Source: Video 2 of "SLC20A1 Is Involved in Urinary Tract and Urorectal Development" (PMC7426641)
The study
The authors knock down the zebrafish ortholog slc20a1a by injecting an ATG-blocking morpholino into one-cell embryos, and study the larval pronephros (kidney), cloaca and hindgut. Injected larvae are graded at 2 dpf by whole-body appearance, from I (normal-looking) to IV (severe). Human genetics and cell culture accompany the fish work.

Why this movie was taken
It is one of two example movies of the excretion assay. Living larvae (4-5 dpf; 5 dpf in the main figure) were kept for 1 h in sulforhodamine 101 (SR101), a red fluorescent dye that labels the intestinal content, washed, then filmed. Single red-channel view, no brightfield. The file has no descriptive caption, so whether this larva is a control/grade I or a grade II-III morphant is not certain; from the file order it is probably a morphant. Frame interval and duration are not stated; the paper monitored larvae for several minutes up to 1 h. Scale bar 100 µm.

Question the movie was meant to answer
What happens over time to the dye-labelled gut content near the cloaca, and does any dye leave the body?

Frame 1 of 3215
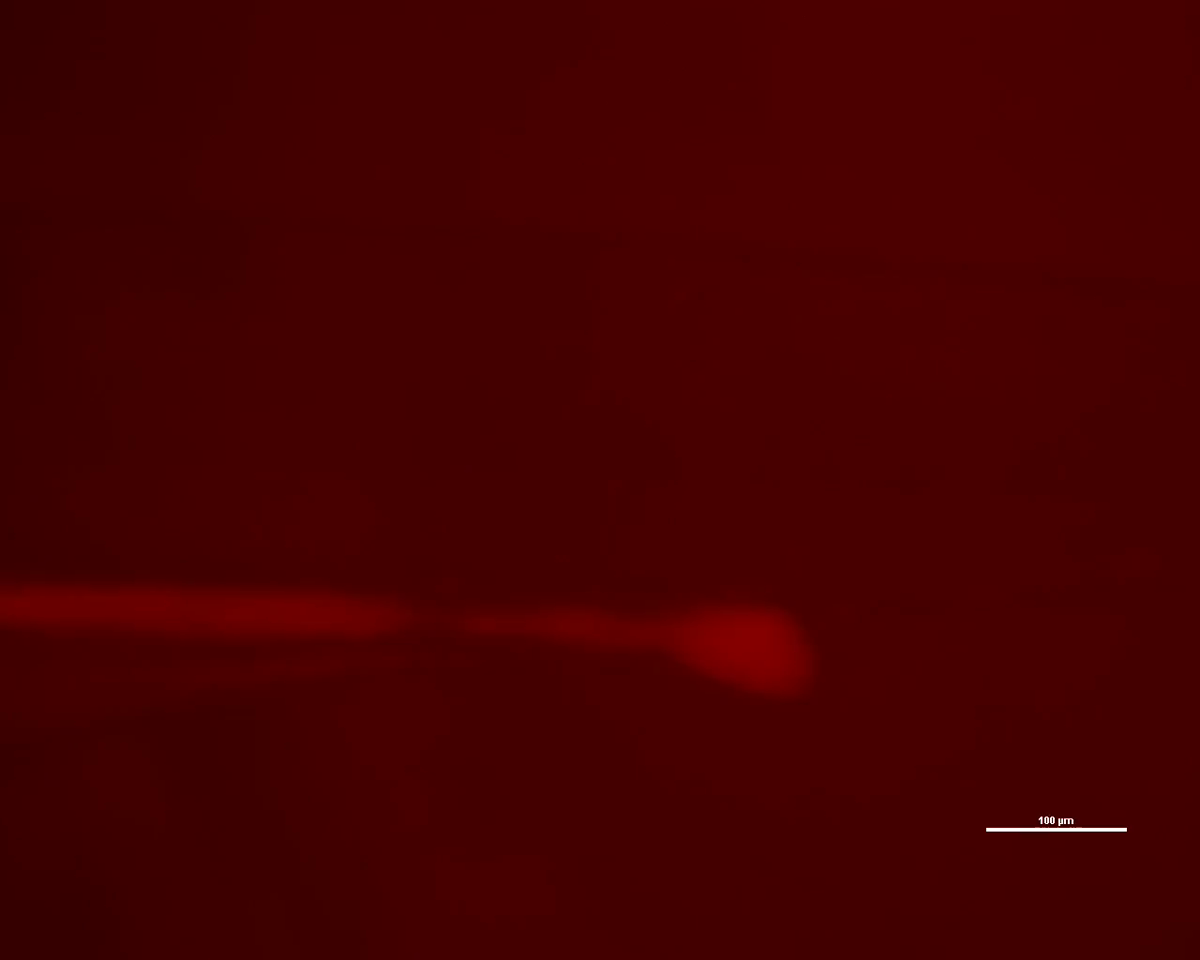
The SR101 the larva took up during its dye bath now fills the lumen of the hindgut, so the signal traces the gut content rather than the gut wall. In zebrafish at 4-5 dpf, a simple epithelial tube wrapped in smooth muscle carries content toward the anus. Enteric neurons and pacemaker activity shape its peristaltic waves, and a terminal sphincter-like region must relax to let content out. The pronephric ducts open close by in the cloacal region, but they are not distinguishable here. The assay asks whether this outlet works: does motility push dye to the end, and does the opening release it? Loss of slc20a1a could impair either step, but age matters too, since the zebrafish cloaca is reported to open for excretion only at about 120 hpf (PMC10050536).

At this moment the hindgut holds its content in separate compartments. A dye column upstream narrows to an almost dye-free gap, probably where the wall is contracted or the lumen collapsed, and beyond it a dimmer neck about 20 µm wide leads into a terminal pouch about 100 µm long and 60-65 µm wide. The pouch ends bluntly with no dye plume outside, so the outlet appears closed. One frame cannot separate normal storage between expulsions from blockage, distension or an outlet that has not yet opened, nor does it reveal whether this larva is a morphant.

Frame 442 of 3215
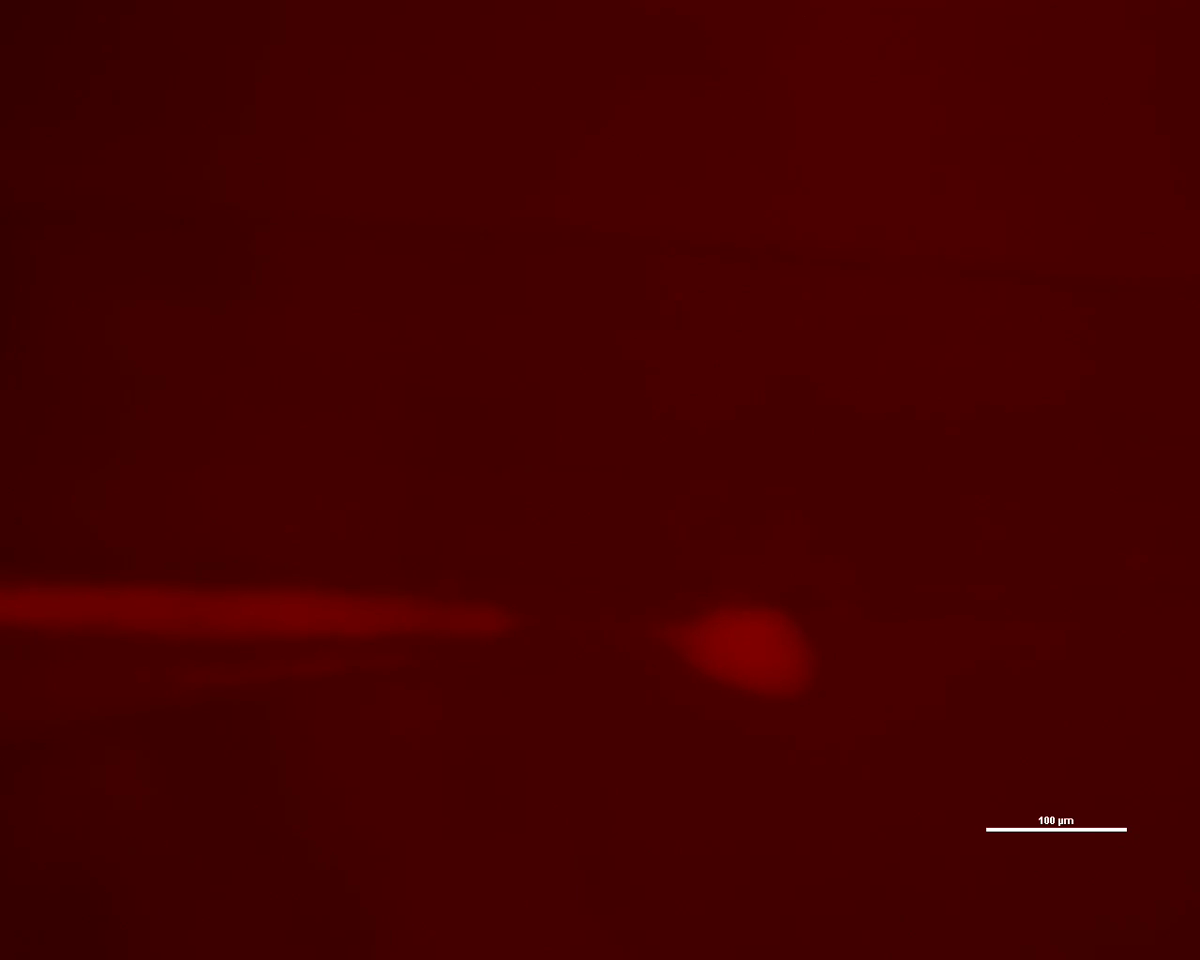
The hindgut has closed off the segment just upstream of the terminal pouch, isolating the pouch from the rest of the content. The connecting neck of SR101 thins to a faint thread, which briefly links column and pouch around frame 67, and is nearly gone by about frame 148. Over the same period the original gap fills in, so the upstream column now ends roughly 75 µm closer to the anus. The dye-poor zone has thus shifted anally and widened to about 100 µm, and it then holds almost unchanged to frame 442.

An anally shifting zone of smooth-muscle contraction, with relaxation behind it, would explain this, though the wall itself is not visible and passive lumen collapse remains possible. The emptied segment had held close to a third as much signal as the pouch, yet the pouch neither enlarges nor brightens, while the upstream column gains a little. So much of this content probably slipped back orally rather than being packed into the pouch, although part of it cannot be traced and may be spread too thinly to see. The pouch keeps its blunt end with no dye outside, so the wall can still move content while the outlet has not visibly released any.

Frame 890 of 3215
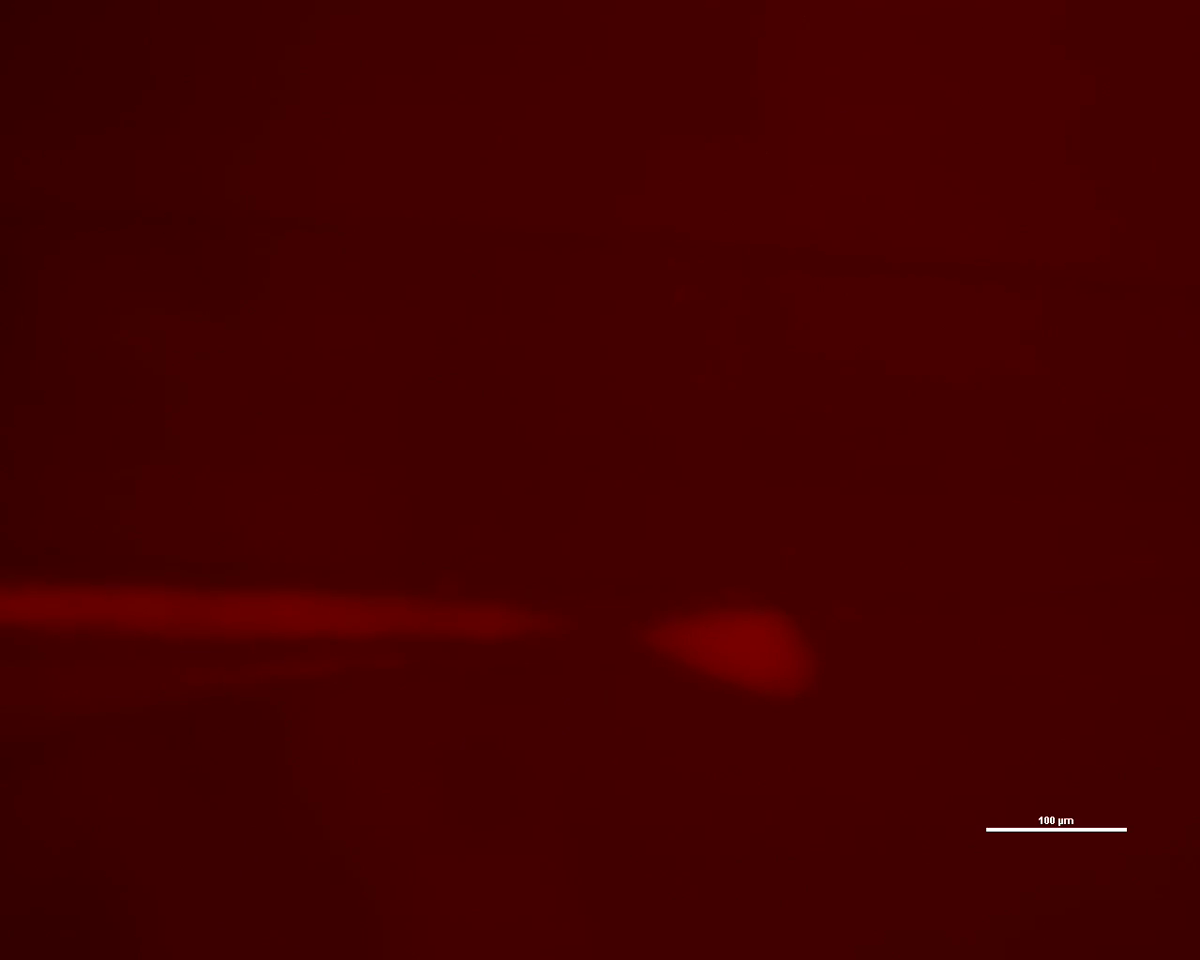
The hindgut is gradually reopening the segment it had closed, so the lumen refills from both ends while the outlet stays shut. The pouch yields first: by about frame 666 its upstream shoulder has drawn out into a tapered neck, with SR101 reaching some 15-20 µm back toward the column. The column follows, mainly after frame 741, sending a fine tip about 30 µm toward the anus. Together these shrink the dye-poor zone from about 100 to 55 µm.

Relaxation of the smooth muscle around this segment is the likely cause, which makes the closure reversible rather than a fixed obstruction. Dye in the new neck probably came back from the pouch, since the two pools have not joined. Mild squeezing of the pouch wall could also push it orally, but the unlabelled wall hides which. The pouch's anal end has not moved and no dye lies beyond it, so content is being redistributed internally, not expelled.

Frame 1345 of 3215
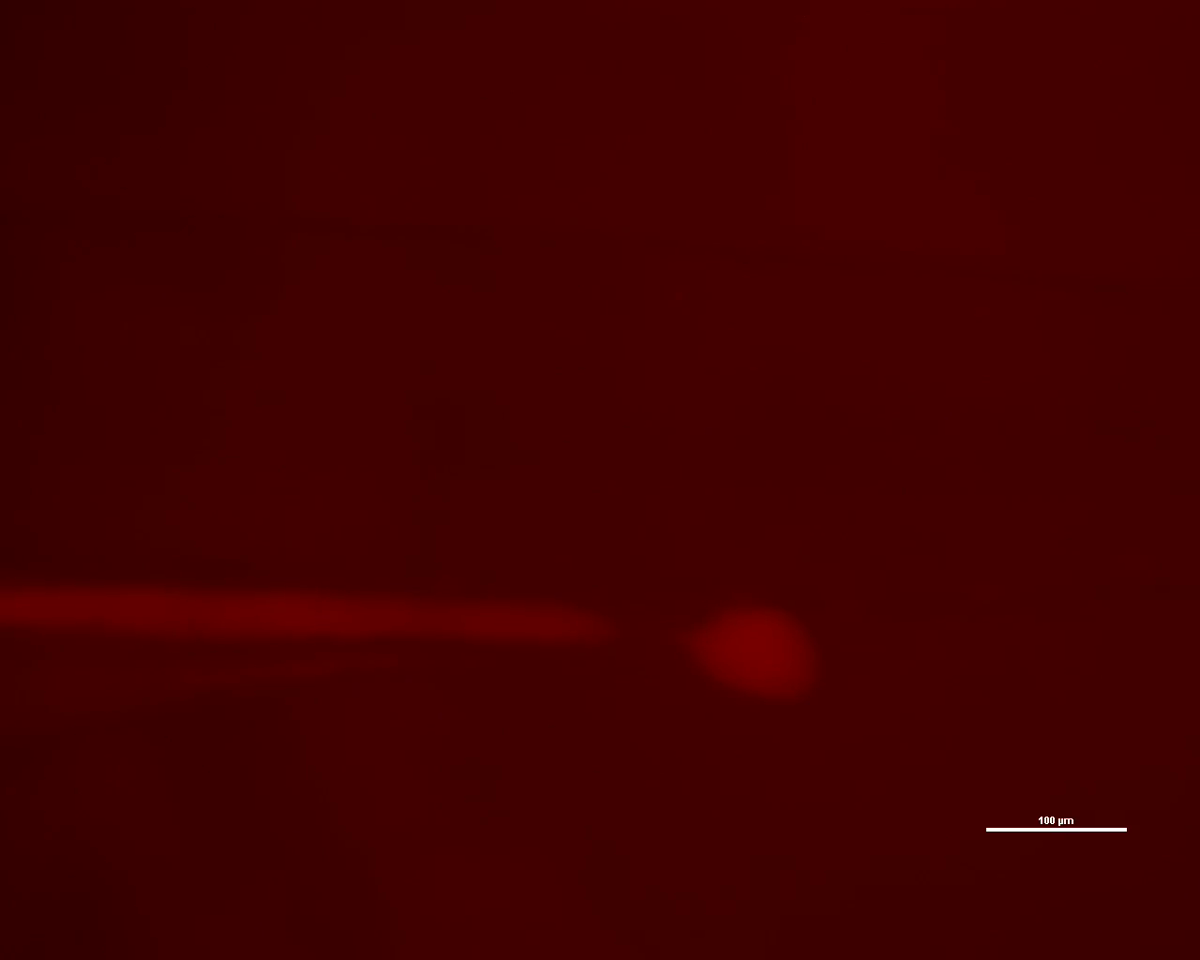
The hindgut is moving its closed segment toward the anus again, letting upstream content advance while packing the neck's content back into the terminal pouch. The SR101 column extends about 40 µm anally as the pouch's tapered neck retracts about 25 µm the same way. The neck draws back mostly early in this stretch while the column keeps advancing, so the dye-poor zone shortens by roughly a quarter, from about 55 to 40 µm.

This paired movement favours a slowly travelling contraction, with the wall probably tightening at the neck and relaxing behind it, over passive collapse of one fixed segment. Because the pouch's anal end stays in place, drift of the larva cannot explain the shift. In other larval zebrafish, weak regular contractions of the distal gut likewise travel caudally (PMC8821699), although without a frame interval the speed here cannot be compared.

The pouch becomes shorter, rounder and slightly wider, by about 5 µm, probably because neck content is pushed into it against a closed outlet. No dye appears beyond it, so transport toward the anus continues without visible expulsion; whether the outlet is blocked or merely at rest remains unresolved.

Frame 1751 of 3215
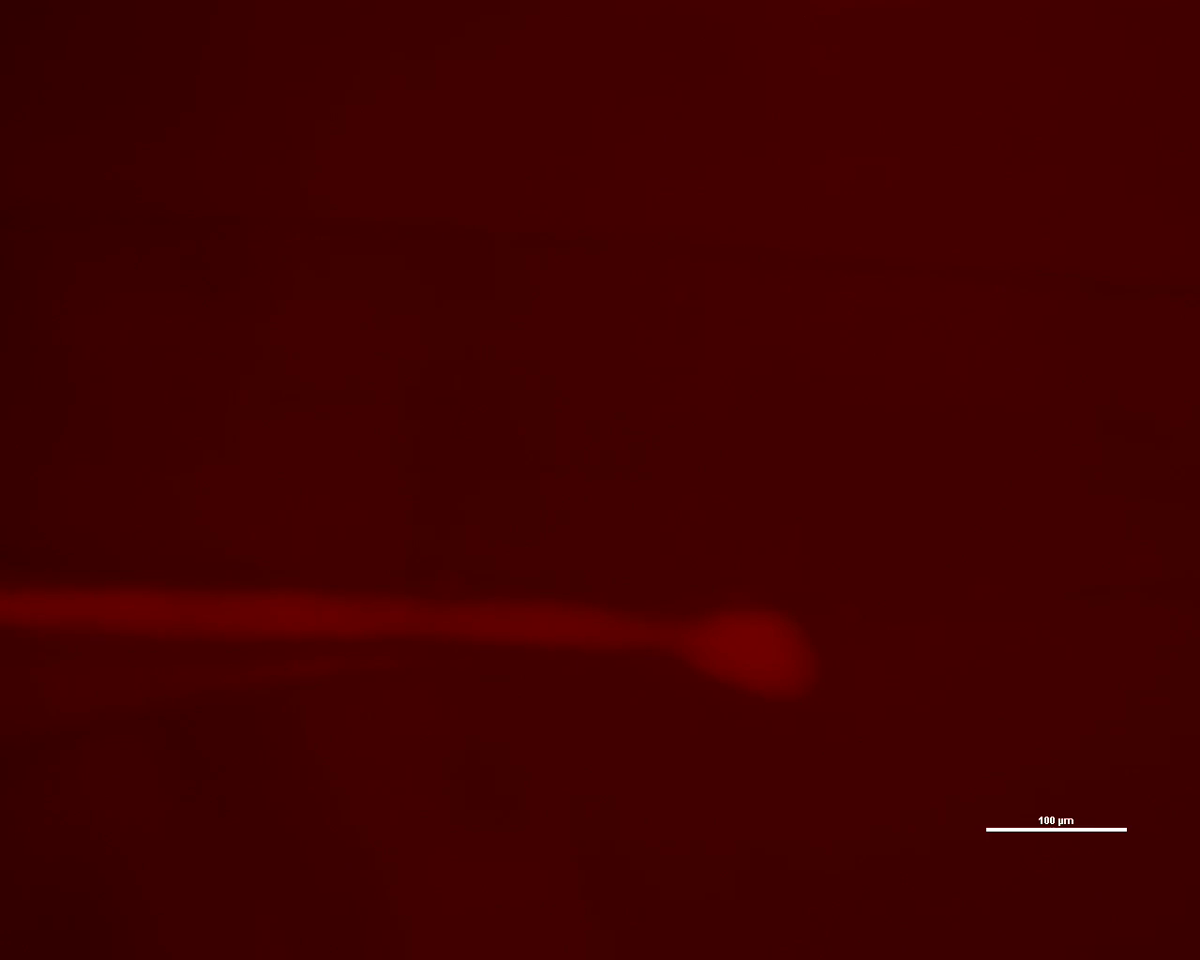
The hindgut has now opened its closed segment completely, joining the upstream content and the terminal pouch in one broad lumen; the only earlier link across the whole segment, near the start, was a faint thread. The segment stays shut until about frame 1480. A faint SR101 thread then crosses the remaining 40-50 µm gap by frames 1548-1616, and by frame 1751 it has widened to a neck about 20 µm across.

Progressive widening along a fixed path suggests that the smooth muscle here relaxed and let content fill the lumen. Pressure from upstream could also have forced a collapsed segment open. Either way, the closure was reversible, which argues against a fixed obstruction at this level.

No large bolus enters the pouch. It narrows by about 5 µm and dims more than the column does, so some of its dye probably moved back into the neck, but the neck gains more signal than the pouch loses, so the rest came from upstream. Its anal end stays blunt and in place with no dye beyond, so free access to the pouch has not been enough to cause visible expulsion. The remaining barrier lies at or near the outlet, whether malformed or simply closed.

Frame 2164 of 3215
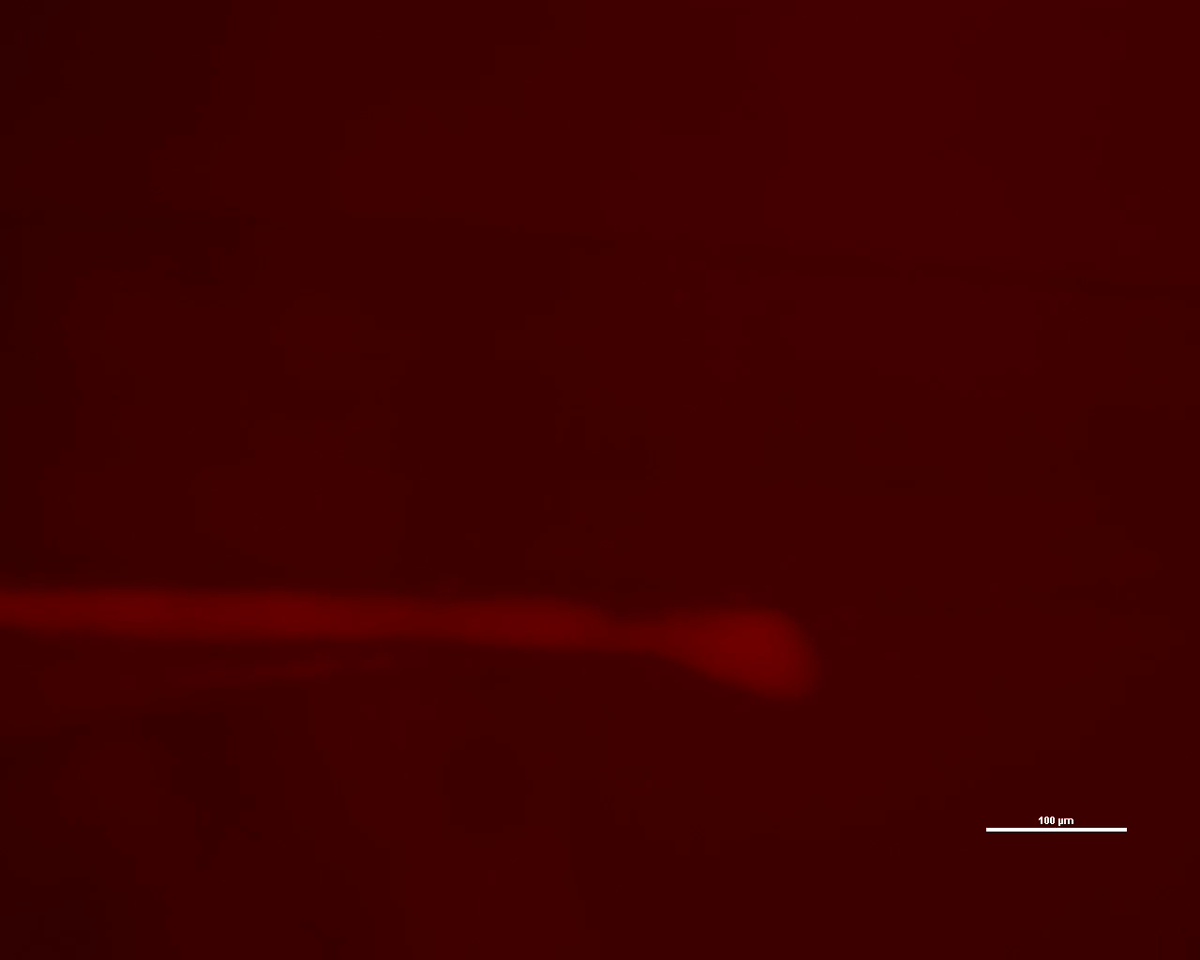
The hindgut keeps its passage to the terminal pouch open, but the narrowest point shifts about 25-30 µm away from the anus. The relaxed region now sits at the pouch entrance. Between frames 1751 and 1957 the pouch's upstream shoulder, previously abrupt, fills into a long taper, while a shallow notch appears where the column ends. Later the neck slims slightly and the taper draws back a little, yet the SR101 pools stay joined.

Local relaxation at the entrance with mild tightening just upstream would explain the shift. A contraction spreading orally is also possible: in other work on larval zebrafish, weak regular waves travel caudally, but strong calcium events in the circular muscle spread both anally and orally from where they start (PMC8821699). While the taper fills, the pouch keeps its signal, the column does not lose any, and the total in view rises, so new content probably flows in from farther up the gut rather than the pouch emptying backward.

The pouch's anal end stays blunt and in place, with no dye beyond it. The wall is still active, but its small adjustments only redistribute content against an outlet that does not visibly open, and they do not show whether that outlet is malformed or simply closed.

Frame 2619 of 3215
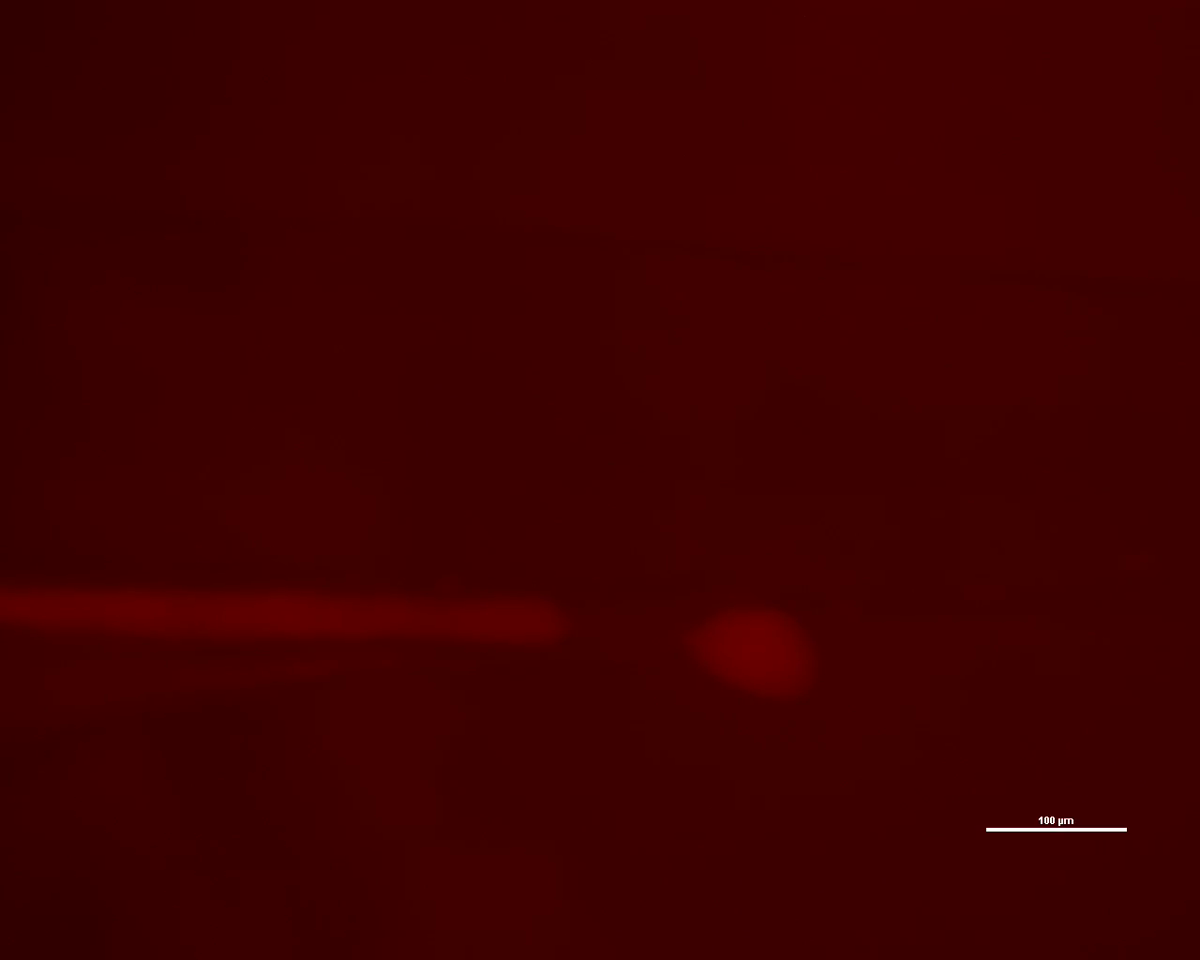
The hindgut has closed the passage again, returning the pouch to isolation and showing that this segment cycles between open and shut. The constriction narrows to a thin SR101 thread by frame 2240 and has lost its visible dye by frame 2316. It closes where the lumen was already narrowest, supporting the earlier idea that the wall there was tightening.

Dye clears in both directions: the pouch's taper withdraws toward the anus, while the column's end retreats orally. After the break, the column backs up by roughly another 15-20 µm, widening the dye-poor zone to about 85-90 µm while the pouch's edge barely moves. As its taper empties, the pouch rounds up but gains no signal, so much of the displaced content probably went orally, some of it beyond the field. This fits a local smooth-muscle contraction spreading slightly upstream better than a purely anal wave, and oral spread of strong contraction events is known from other larvae (PMC8821699), although passive collapse as upstream pressure falls is possible.

The pouch keeps its blunt anal end, with no dye beyond it. Even a complete open-and-close cycle has produced no visible expulsion, so motility persists without effective emptying; whether the outlet is malformed or just closed remains unknown.

